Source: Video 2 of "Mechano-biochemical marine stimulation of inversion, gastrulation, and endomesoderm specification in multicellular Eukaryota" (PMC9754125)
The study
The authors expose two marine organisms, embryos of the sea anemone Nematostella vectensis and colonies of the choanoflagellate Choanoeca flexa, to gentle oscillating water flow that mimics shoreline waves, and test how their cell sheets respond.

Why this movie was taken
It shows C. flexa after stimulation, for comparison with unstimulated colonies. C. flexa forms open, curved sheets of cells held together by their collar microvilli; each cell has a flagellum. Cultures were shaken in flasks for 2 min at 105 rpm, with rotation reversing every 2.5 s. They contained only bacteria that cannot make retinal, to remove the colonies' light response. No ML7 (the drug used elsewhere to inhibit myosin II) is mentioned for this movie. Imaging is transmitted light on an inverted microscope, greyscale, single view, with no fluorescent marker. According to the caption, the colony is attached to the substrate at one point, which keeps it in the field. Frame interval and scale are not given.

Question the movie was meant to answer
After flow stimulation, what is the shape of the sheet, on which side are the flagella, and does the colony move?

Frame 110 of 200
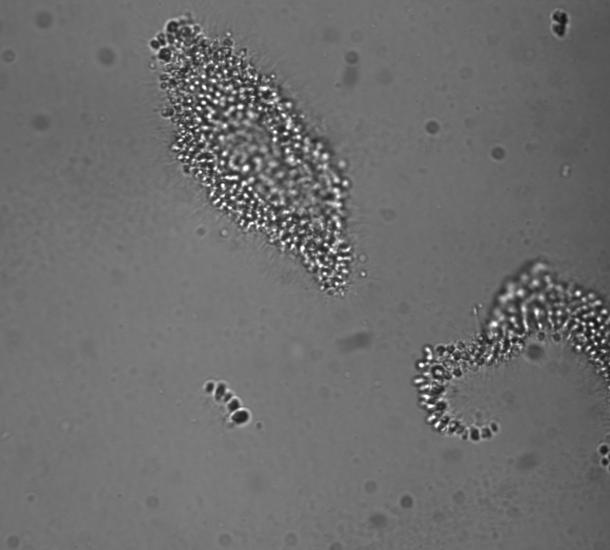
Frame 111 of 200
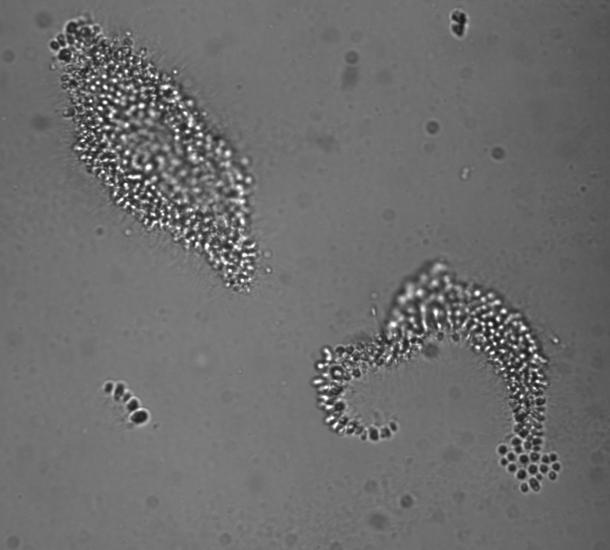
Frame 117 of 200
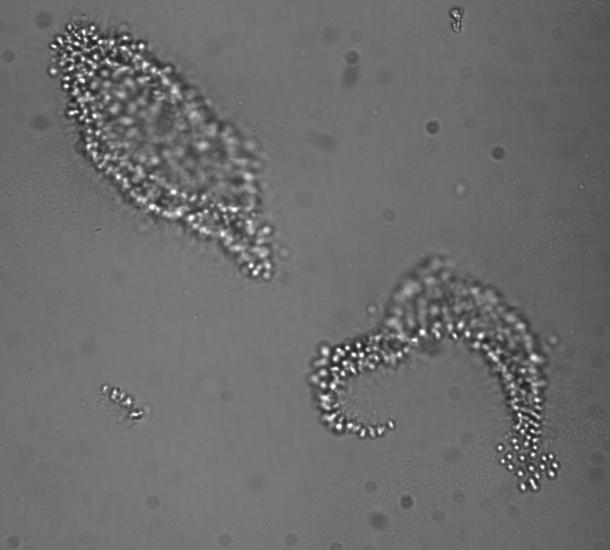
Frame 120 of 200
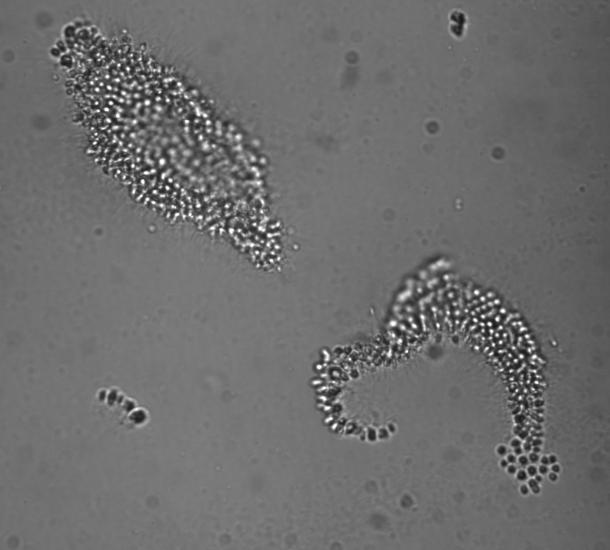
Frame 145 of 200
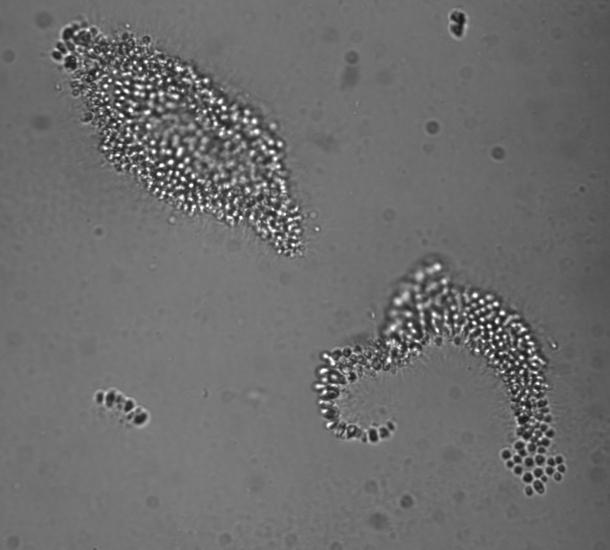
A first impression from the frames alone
One sheet may hold regions of opposite curvature or a twist. Seen: the hook is a single side-on row with hairs in its hollow and a bare outer face. Where it meets the raised, blurred upper arc, the outline has an outward-facing notch, so the sheet does not bend one way along its whole length. The notes also record a thinner fringe outside the limb near the patch. The form persists through frame 200. Established knowledge from light-response work: inversion is generally described as a coordinated switch of the sheet. Inference: this sheet may be twisted like a ribbon, or may hold a lasting boundary between flagella-in and flagella-out regions after the same stimulus as the large colony. A stable boundary would mean that the switch can be local and does not have to spread across collar contacts.

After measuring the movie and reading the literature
Colony bends two ways, cause untested
In one shaken choanoflagellate colony, flagella line only the hollow side of the curled end but stick out from both flanks of the other limb; ordinary bending of a single strip can explain this, and no test here shows that part of the sheet switched while the rest did not.

What is missing comes first. No calibrated stack, no view of this colony before shaking and no label of collars or myosin exist, so cause cannot be tested. The depth test that could be run gave a mixed answer.

A Choanoeca flexa colony is a sheet one cell thick, normally with all flagella on one face, so the side on which they protrude tells which way the sheet bends. The first reader suspected that the horseshoe-shaped neighbour bends in opposite ways along its length, and asked whether part had inverted while part had not.

In this one colony the pattern is real. The hook has flagella in its hollow and none outside: moving texture is about 2.4-4.4 times background inside and 0.8-1.0 outside. The other limb has fringe on both flanks, about 2-4 times background. A single-frame measure puts both limb flanks above the flat patch in 5 of 5 frames from 114 to 200, the outer always weaker. The patch and the hook's bare face serve as internal controls. Across colonies, outer fringe is nearly absent in unstimulated Video1 and ML7-treated Video5, and strong in Video4 and in the large colony here. The measure fails in Video3, where hairs visible by eye go undetected. The two-way pattern appears in 1 of 6 colonies, and in none of the four other movies.

What shape produces it? The fringe lining the hollow passes the notch without a gap, which favours one strip with flagella on one face, curled at one end and arched or twisted at the other. I first thought the limb a ridge because, at one level, its flanks and midline differed in focus. Five slices supported this clearly in only two, marginally in one, and opposed it in two. An open ridge, a closed tube and a fold therefore all remain possible. The link through the raised left arc is out of focus and unresolved.

A lasting border between switched and unswitched regions is not excluded, but nothing measured requires it. The notch is no evidence: fringe-free colonies in Videos 1 and 5 have notches too.

The source paper scores colonies as inverted or not (Figure 5E) and mentions rod-like flagella-out pieces after fixation, but in what I read it does not discuss this neighbour. The nearest work opened, by Fung and colleagues, models inversion with intermediate shapes that hold rings of inflection. What remains new is one asymmetric example that lasts through a clip of unknown duration. The 2019 light study was not available to check.

Verdict: a real mixed form in one colony, probably ordinary bending. Before-and-after stacks with stained collars would decide.

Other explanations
1. Lasting boundary between a switched and an unswitched region. For: different fringe pattern in the two ends, stable from 114 to 200. Against: no gap in the inner fringe; bending alone suffices. Required tests (before/after views, collar angles) not available. About 0.12.
2. Closed tube, rim-to-rim fold or double layer at the limb. For: two-sided fringe; mixed depth profile fits this as well as a ridge; the source paper reports rod-like flagella-out fragments. About 0.17.
3. Two fragments touching at the notch. For: texture and focus change there. Against: inner fringe continuous; both move together with stage shifts. About 0.08.
4. Jitter or blur imitating fringe. Against: patch and hook outer face stay near background in the same frames; single-frame measure agrees. About 0.03.
Contact with the substrate at the flat patch could shape the limb under any of these; untested.

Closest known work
Nearest opened: PMC7616088 (Fung et al. 2023; passages). It models C. flexa inversion as a double-well switch; intermediate shapes carry a ring of inflection points 'similar to those seen in experiments on C. flexa'. Same: opposite curvatures in one sheet. Differs, and all that is left as new: one asymmetric strip-like colony, after shaking, that keeps its form through the clip.
PMC9754125 (source, opened): rod-like flagella-out fragments, binary scoring.
PMC13366479 (C. flexa aggregation): word search only, no match.
PMC5062935 (Pleodorina inversion) and PMC12004702 (light pathway): abstracts only.
Brunet et al. 2019 was not found in the searches and not read, so prior description there cannot be excluded.

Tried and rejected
Simple-threshold outline leaked along the vignetted background and lost the outer limb; replaced by a local-contrast mask. Region skew after about frame 145 discarded because registration misplaced small boxes. Patch minimum/maximum did not index focus. The single-level depth profile that first suggested a ridge was not upheld in all slices, so the ridge claim is withdrawn as a result and kept only as one possibility. Video3 rejected as a negative control because the measure misses hairs visible by eye. The notch rejected as evidence of reversal.

